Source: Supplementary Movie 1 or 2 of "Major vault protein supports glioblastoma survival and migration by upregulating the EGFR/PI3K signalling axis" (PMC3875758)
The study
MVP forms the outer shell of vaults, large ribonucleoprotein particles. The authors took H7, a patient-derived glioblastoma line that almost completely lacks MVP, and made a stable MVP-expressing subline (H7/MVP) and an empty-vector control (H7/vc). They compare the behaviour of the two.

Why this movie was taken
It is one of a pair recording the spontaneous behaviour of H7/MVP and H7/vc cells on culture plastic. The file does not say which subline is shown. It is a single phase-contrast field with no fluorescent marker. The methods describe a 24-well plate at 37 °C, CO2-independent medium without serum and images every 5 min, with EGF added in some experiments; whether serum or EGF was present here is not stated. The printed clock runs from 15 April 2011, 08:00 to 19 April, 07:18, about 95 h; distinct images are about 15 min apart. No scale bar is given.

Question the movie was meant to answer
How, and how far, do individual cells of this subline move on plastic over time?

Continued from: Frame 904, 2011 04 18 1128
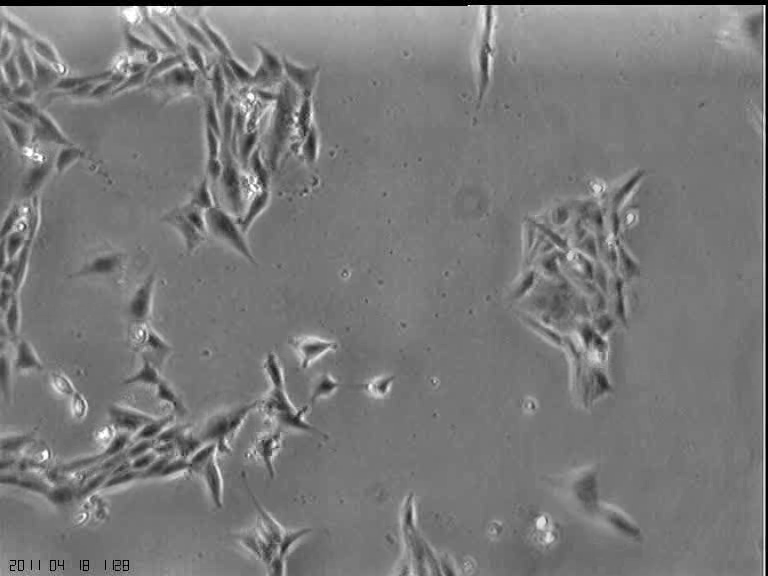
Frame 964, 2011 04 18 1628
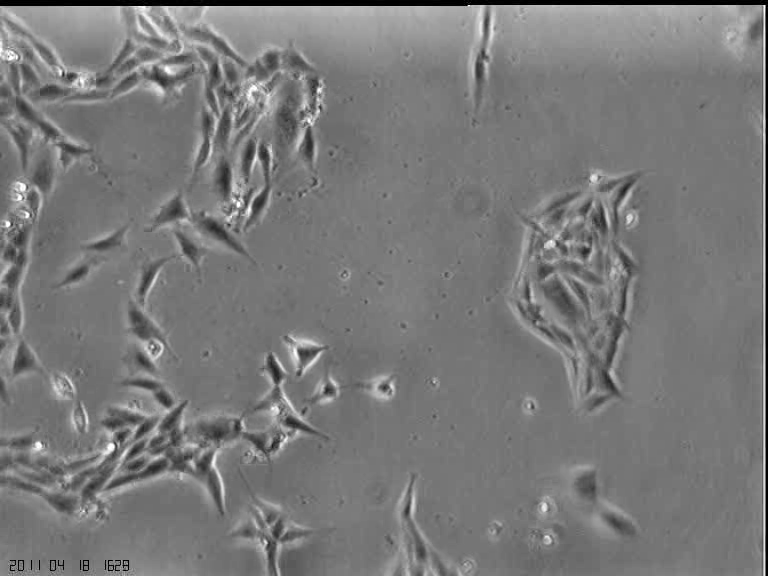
Division now spaces out the cells above the chain, in near synchrony. The two remaining members of the former foursome, spread at 11:28, are both spherical by 12:08. The lower is a doublet minutes later, and each has given way to two dark, pointed cells by about 13:08. The upper daughters separate by about one cell width and align in parallel by 14:48, while the lower ones stay end to end. The other two members rounded near 07:00, so all four have now probably divided. If they descend from the divisions late on 16 April, their cycles run roughly 33 to 40 h, and the pairing could reflect shared birth or inherited timing; correlated cycle lengths among related cells are reported in other cancer lines (PMC7018508).

One cell detaches from the top cluster's lower flank by 13:08 and elongates, narrowing the gap to these daughters without a long crossing. A cell rounded at that cluster's upper edge at 15:28 is flat by 16:28, fitting mitosis.

The pale doublet's ovals stay joined at a waist past 14:08 and show a gap by about 15:10.

The right-hand group's marginal cells stretch into a smooth, taut rim, suggesting shared contractile tension. The chain's granular cell flattens against its neighbours, so it probably survives.

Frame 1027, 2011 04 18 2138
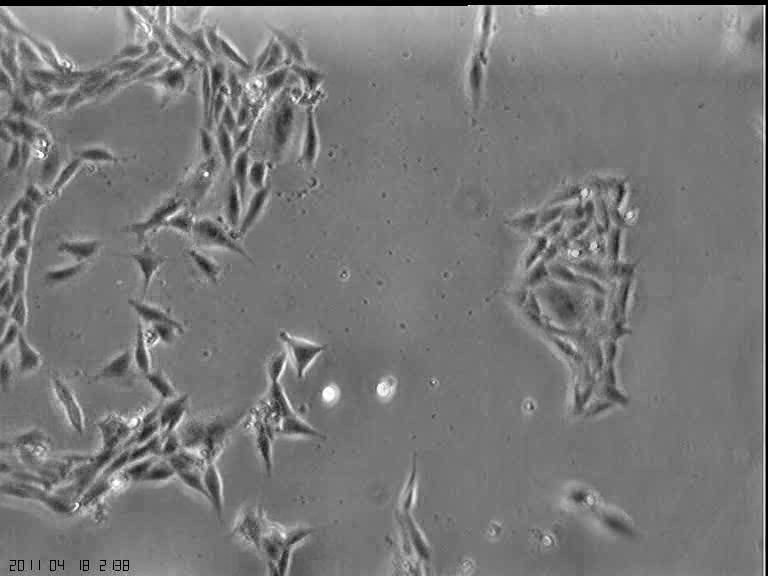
The cells above the chain keep exchanging contacts over short distances. The top cluster reaches the upper daughter pair by 17:19, but that bridge is gone by 18:59 and the pair stays behind, aligned in parallel. Another pair breaks from the left-edge group by 18:08, then its trailing tip touches the group again by 21:38. Protrusion therefore works, but weak junctions and little persistence probably limit travel.

Right of the chain, two cells joined by a thin process until about 20:18 have both become bright spheres by 20:48 and lost the link. Near-synchronous mitosis is plausible, perhaps in sisters, but both are still round, so detachment or death remains open.

The right-hand group's upper margin becomes ragged as its spike withdraws, while its lower margin stays smooth, so the tension inferred there may be local and temporary. Brief rounding along the margin, including a cell bright at 20:48 and flat by 21:38, fits division. The pale doublet is one elongated outline again by 18:08, so abscission is still unproven. A cell low in the top cluster looks pale and granular around 19:48, yet dark, spread cells occupy that place by 20:48, so surface activity or passing debris fits better than death.

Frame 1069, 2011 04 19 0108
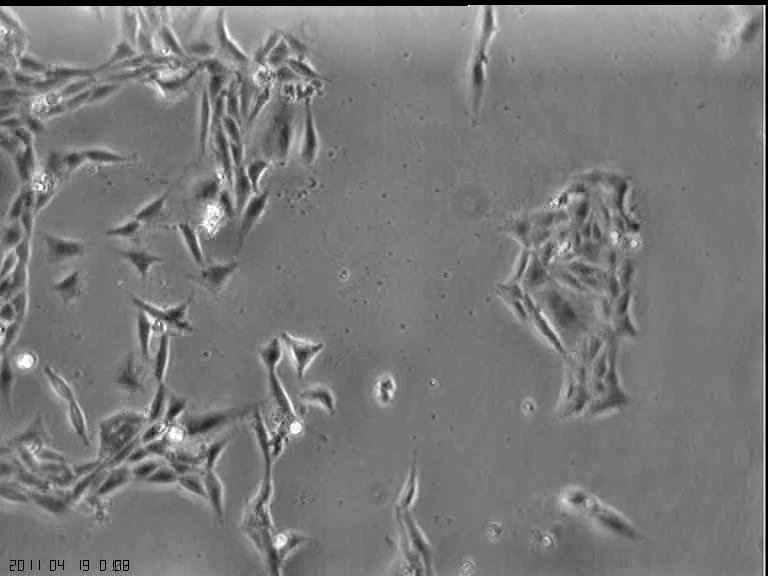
Near-synchronous rounding has led to different outcomes so far. Of the two spheres right of the chain, the left becomes a doublet by 22:48 and flattens into a curved, spread form beside the chain's right-hand group by 23:28. That fits mitosis, although separate daughters are not clear later. Its partner stays put, turns granular and shows two dark lobes by about 00:40 without respreading, so slow division, failed mitosis and death all remain possible.

A spread cell low on the top cluster's flank rounds by about 23:40, stays spherical for about an hour, then becomes a bright, granular mass by 01:08. That timing fits violent blebbing at mitotic exit, though death is also possible. The gap there stays open to the neighbours below. Pointed cells at the left edge and at the chain's right-hand group also round and remain so at 01:08, outcome open.

That right-hand group sends a long process down to the bottom-edge cells by 23:28, bridging them without real travel. The pale doublet is again two tapered bodies, still joined at a narrow waist, so abscission remains incomplete.

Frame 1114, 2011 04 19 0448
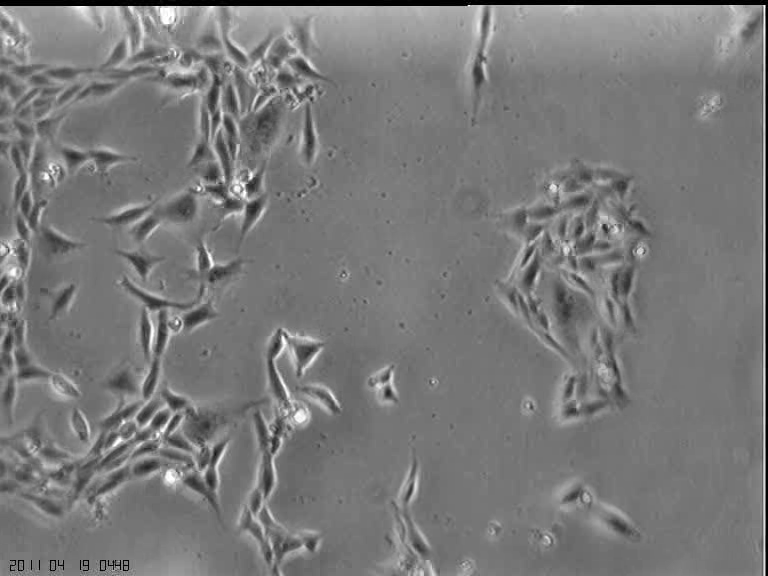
Slow divisions are now resolving, so several rounded cells were dividing rather than dying. The isolated granular cell right of the chain, round since about 20:48, re-adheres as two dark bodies that are angular by 04:48; a prolonged mitosis fits best. The blebbing mass under the top cluster is gone by about 02:08, with slender spread cells in its place and their long edges soon bridging to neighbours. Blebbing at mitotic exit is thus the better reading, though a detached corpse could look the same.

The left-edge sphere becomes lobed by 02:28 and flattens by 02:58, after more than three hours of rounding, fitting a slow mitosis; the rounded cell at the bottom edge also flattens. Soon after, the pale doublet's waist has parted, by about 03:08. Its upper half contacts the respread left-edge cell, whose pull may have helped break the bridge. The two tips come close or touch again around 03:48 to 04:18, then lie apart at 04:48, so this is not yet a lasting separation.

Above the chain, the curved cell loses its right-hand neighbour, then reaches the upper pair by 04:48: another local exchange. The chain's right-hand sphere remains bright, its fate open.

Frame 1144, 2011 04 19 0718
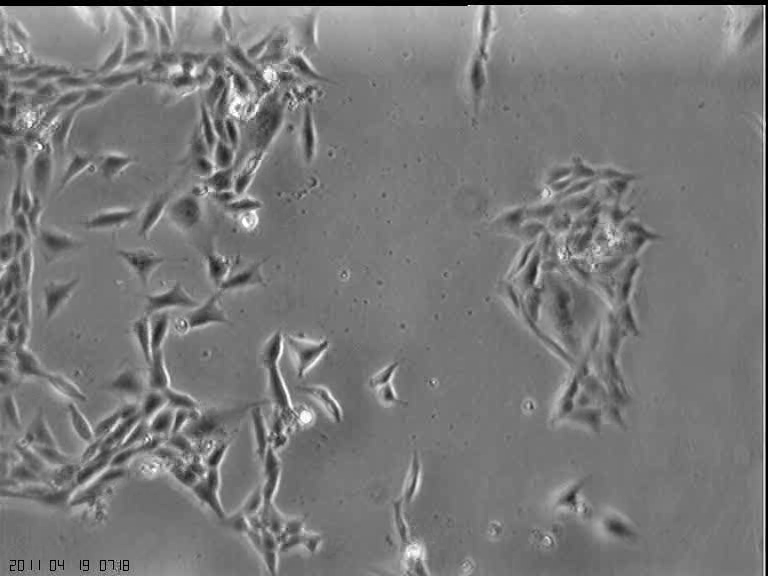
The population ends the recording still dividing and reshaping its contacts, not dispersing. The curved cell above the chain withdraws its long arm by 05:48, lets go of the upper pair and becomes a compact triangle against its lower neighbour, consistent with weak adhesion at the tip and contraction of the body.

On the top cluster's lower flank, a cell is spherical at 05:48, lobed at 06:08 and slender by 06:58, fitting mitosis. The cell below it has just rounded, as has one at the bottom edge, outcomes open. The isolated pair right of the chain spreads into two pointed bodies, supporting a slow but completed division. The pale doublet's halves are both elongated, but their tips lie close or touching again by the end, so abscission is likely rather than proven. The chain's right-hand sphere is still bright after about nine hours, so arrest or death is likelier.

After 95 h cell-covered area has roughly doubled, yet most of the middle remains empty: growth and short-range exchange outweigh travel. Without knowing which subline this is, none of this can be attributed to MVP.

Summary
Glioblastoma cells on plastic attach, polarise, divide and repeatedly make and break contacts, presumably by actin protrusion, adhesion turnover and contraction. About thirty scattered, modestly spread cells (15 April 08:00) mostly flattened into spindles and triangles by 20:00. By 16 April 12:20 local growth was joining them into colonies. The whole field shifted between 12:20 and 13:08, almost certainly during handling, since the companion field jumped at the same time; most spread cells held on. One granular cell fragmented by 13:28, almost certainly dying.

The isolated pair became about four cells by 23:08 on 16 April, then loosened on 17 April. On 18 April all four probably divided, two after rounding near 07:00 and two near 12:00, helping to populate the space above the chain. Rounding had mixed outcomes: brief mitosis, mitosis delayed by hours, reversible rounding, detachment or probable death. Bridges formed and parted throughout. By 19 April 07:18 cell-covered area had roughly doubled, with branching multicellular strands and a dense right-hand colony, yet much of the middle and right remained empty. Proliferation and short-range rearrangement therefore dominated.

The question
Partly answered. Cells moved by extending pointed processes, elongating and withdrawing their rears, usually over about a body length and often between neighbours. One clear long crawl was seen: a small cell left the bottom-edge group near 16:30 on 15 April and travelled until about 05:40 on 16 April, over roughly ten of its own lengths, passing one neighbour before settling beside a small round body. The fastest displacement, on 17 April from 20:58 to 21:48, was a long-rounded cell leaving the top pair and reaching the right-hand colony; it never spread, so drift or rolling is likelier than migration. The foursome's upper cell, by contrast, moved less than a body length before meeting the top cluster. The open middle at the end supports limited dispersal. Shared shifts near 16 April 12:44 are not migration. Without a scale bar, speeds in micrometres are unknown. The companion field on the same clock starts denser and keeps more separate, slender spindles, but neither subline is identified here, so any MVP effect is unanswered.

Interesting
First, mitotic timing varied within a probable family. The four cells born late on 16 April rounded in two near-synchronous pairs, giving cycles of roughly 33 to 40 h, while an unrelated spindle stayed round for over four hours before dividing. Related cancer cells can share cycle length (PMC7018508), and slow mitoses may reflect spindle-checkpoint delay. I am fairly confident of the divisions, less so of which cells are sisters. Track histone-labelled cells, with and without checkpoint inhibition.

Second, the pale doublet by the chain parted and rejoined from 18 April 15:10, parted again by about 03:08 on 19 April, and its tips met again later. This suggests delayed abscission aided by traction; low to moderate confidence, since two cells touching could look alike. Label midbodies and tubulin, and cut the bridge by laser.

Third, the right-hand colony formed a smooth, taut rim by 18 April 16:28, whose upper part became ragged by 21:38. Transient supracellular tension could restrain dispersal; low confidence. Test with traction-force microscopy, actin and N-cadherin imaging, and myosin inhibition, comparing both sublines.

